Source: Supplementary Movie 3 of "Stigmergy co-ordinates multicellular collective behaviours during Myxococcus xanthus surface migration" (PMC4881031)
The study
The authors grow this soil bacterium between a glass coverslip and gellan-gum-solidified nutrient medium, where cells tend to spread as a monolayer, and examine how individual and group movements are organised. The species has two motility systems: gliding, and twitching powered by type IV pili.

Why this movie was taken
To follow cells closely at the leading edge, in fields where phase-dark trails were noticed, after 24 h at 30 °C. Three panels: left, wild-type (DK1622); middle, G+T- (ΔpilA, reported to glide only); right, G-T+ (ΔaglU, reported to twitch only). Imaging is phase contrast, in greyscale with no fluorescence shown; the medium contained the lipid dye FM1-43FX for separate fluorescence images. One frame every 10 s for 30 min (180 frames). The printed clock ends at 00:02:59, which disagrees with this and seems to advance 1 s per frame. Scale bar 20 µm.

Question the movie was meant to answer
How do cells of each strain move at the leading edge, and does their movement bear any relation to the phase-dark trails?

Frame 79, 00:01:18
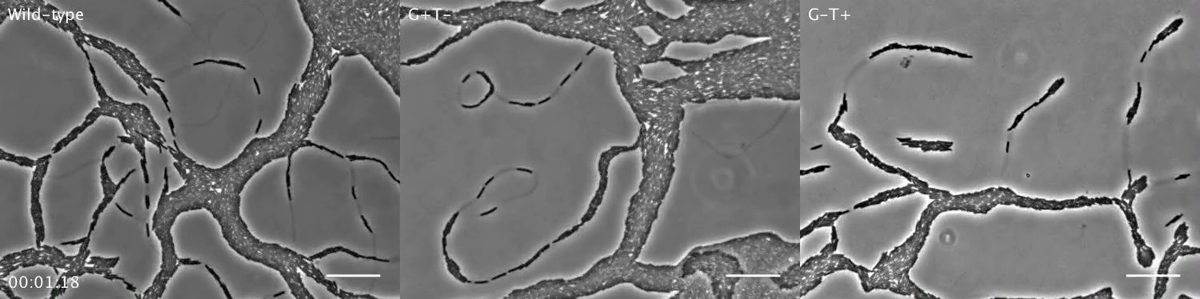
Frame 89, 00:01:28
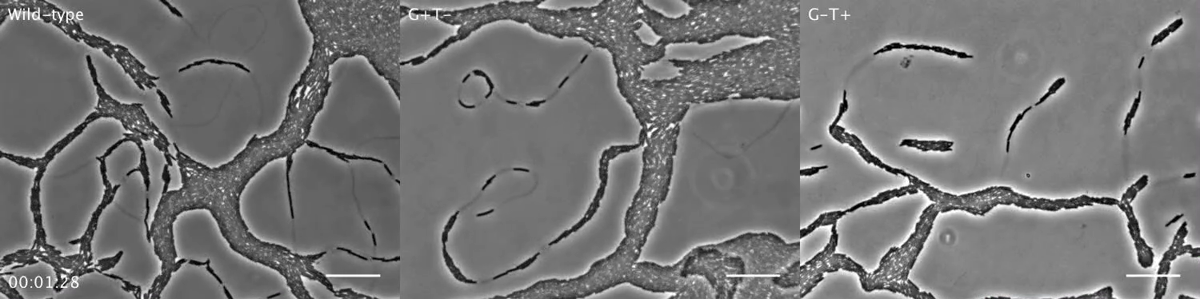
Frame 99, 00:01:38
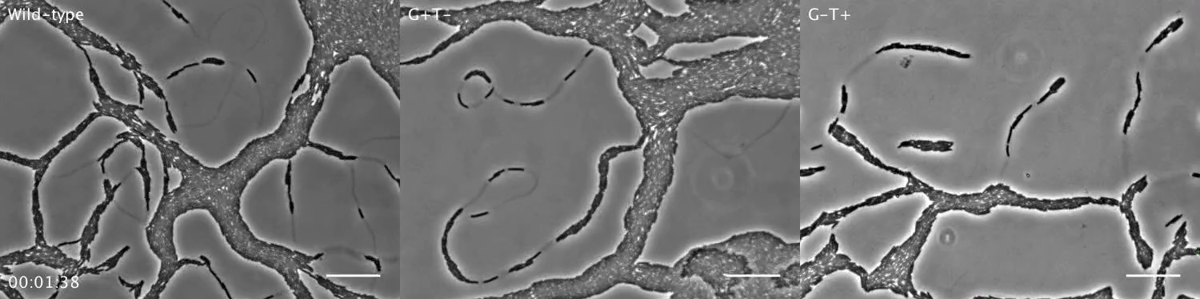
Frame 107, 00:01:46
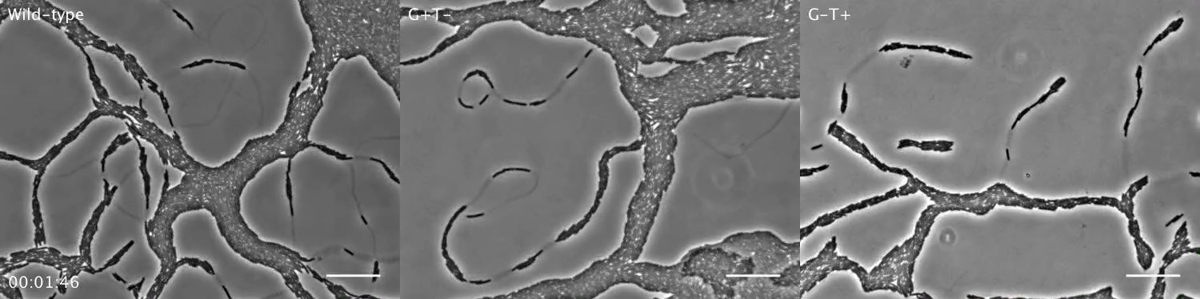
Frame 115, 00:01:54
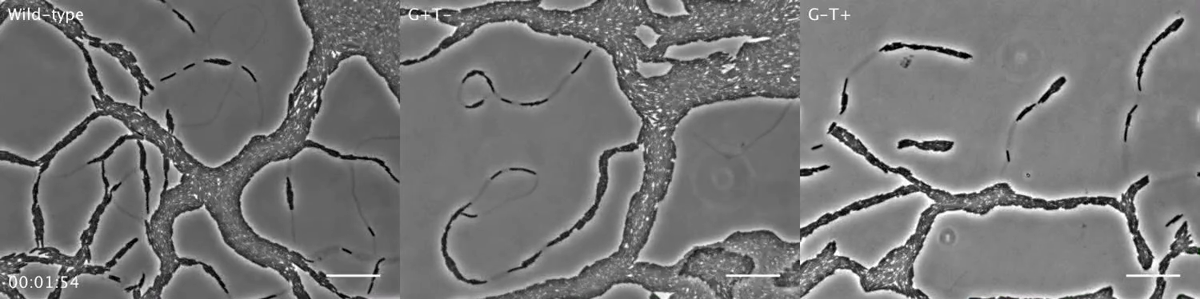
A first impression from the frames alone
A compact spike crosses apparently unmarked ground, and its path is later reused: a possible trail birth. Seen: up to about frame 77 I see no dark line here. A thick, pointed group then grows from the lower raft (87-118) and reaches the main stream (123-128). It breaks up by 133, leaving one or two cells on its axis. A faint mark seems to remain around 144-149, and a few cells travel and separate along the same axis at 154-180. Most other wild-type trips in the movie follow marks that already existed. Inference: new ground may be opened by multi-cell groups, with single cells then using the path. That would be a division of labour between pioneering and following, and it bears on whether trails are left by cells or lie ahead of them.

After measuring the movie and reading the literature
One bacterial pack leaves a reusable trail
In one event, a small pack of soil bacteria crossed a patch with no visible track, a faint dark line was then seen on its path, and a few cells later moved back along that line.

Two tests that the wider claim needs could not be made: trail contrast after a lone cell's first passage at this magnification, and lipid staining before the pack arrived. The test that could be made, who opens new ground, went against it. What follows is one event.

When Myxococcus spreads under a coverslip, faint dark lines run between its streams. Do cells leave them or find them? Between the lower raft and the main stream, the axis later taken by a spike shows no line for 60 frames (contrast -0.15, then +0.06), while an older trail nearby is read as -3 to -10. The raft tip bulges from about frame 35, turns onto the axis at 80-91 and advances at about 1.6 µm/min as a pack 1.6-2 µm wide, touching the stream at 126-127. After it breaks, a line of similar width remains. A fixed segment falls from +0.31 to -4.73; 0 of 12,716 overlapping segments on never-visited ground changed as much. Drift is negligible and the line is present on an apparent codec key frame. Near the raft end it is weak or unmeasurable later. One crossing follows at 158-169, by about two or three cells, opposite to the spike.

The source's Figure 4A/B, taken of this field afterwards, shows cells on the axis and lipid stain running past them, unmarked by the authors. So the visible contrast very probably arose with this passage. That it is newly deposited lipid is inferred. Faint lipid trails are not phase-dark, so an older hidden deposit remains possible; and one crossing, with cells always left at the stream end, cannot show guidance.

The division of labour is not supported as a rule. In Movie 2's forward zone, objects of one or two cells made 1,781 of 5,648 first-visited pixels, and single cells lead one arc while a pack leads another. The paper names single pioneers in wild-type and describes rafts followed by isolated cells for the non-gliding mutant. A search of all three panels found no second clear birth on open ground, so the main movie offers one case and no single-cell comparison. The other movies do not resolve most trails.

The principle is in the source, and membrane deposition behind gliding cells was shown earlier. What is left as new is a single before/after record of a dark trail behind a wild-type pack. Scoring contrast after lone-cell and pack passages in the original images, with lipid dye imaged before and after, would decide whether pack size matters.

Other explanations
(1) An older sub-visible lipid trail was followed and thickened. For: lipid trails without phase contrast exist. Against: the raft tip was broad and pointed elsewhere until about frame 80, with contrast about 0 over the first 60 frames. Needs dye images before passage, which do not exist. About 0.25.
(2) Groups and singles both pioneer. For: in Movie 2 wild-type at x<250, objects of at most 30 px (about one or two cells) made 1,781 of 5,648 first-visited pixels, 31-90 px 2,144, larger 1,723; singles lead one arc; the paper names single pioneering cells. Caveat: those pixels may carry trails that Movie 2 does not resolve. About 0.85.
(3) A furrow alone. Against: washed furrows look phase-bright, and the axis takes lipid stain. A furrow may coexist; not measured here. About 0.05.
(4) Compression ghost, drift or halo. Against: key frame, drift, control segments. Below 0.03.
(5) The reuse is chance, or cells that never left the stream end simply moved back. One crossing cannot exclude it. About 0.3.

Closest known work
Nearest: PMC4881031 (opened), the source. Same field, and same idea that vanguard cells leave matrix trails that others follow; it infers deposition, names single cells as wild-type pioneers, and describes raft-then-single order only for G-T+. PMC3721248 (opened): gliding cells deposit outer-membrane material with slime in their wake, and cells follow trails; differs in single cells, fluorescence and EM. PMC4880591 (opened, review): single gliding cells explore and leave trails that others may follow. PMC2230681 (opened): model with slime left behind cells and trail turning. PMC5253354 (abstract opening only): furrow stigmergy in twitching biofilms. Left as new: one before/after record of a phase-dark trail appearing behind a wild-type pack.

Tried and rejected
Before/after contrast by object size in Movie 2: about 0 for all sizes with no positive control there, so uninformative on deposition. Field-wide random-axis null: contains real trails, replaced by never-visited ground. Strict frontier count in Movie 2: 6 events (1 by an object of at most 30 px, 5 by 31-90 px, none larger), too few to use and leaning toward small files. New-ground events in the main movie: dominated by loosened cells in crowded streams. Search for other births and for visits that left no trail: recovers this axis, but the many no-trail segments (34 wild-type, 18 G+T-, 1 G-T+) lie mostly in streams, halos or on edges of old trails, so neither a failure rate nor a single-versus-group comparison could be taken from it. Parallel axes at 6 px read about +2 because their flanks catch the line.

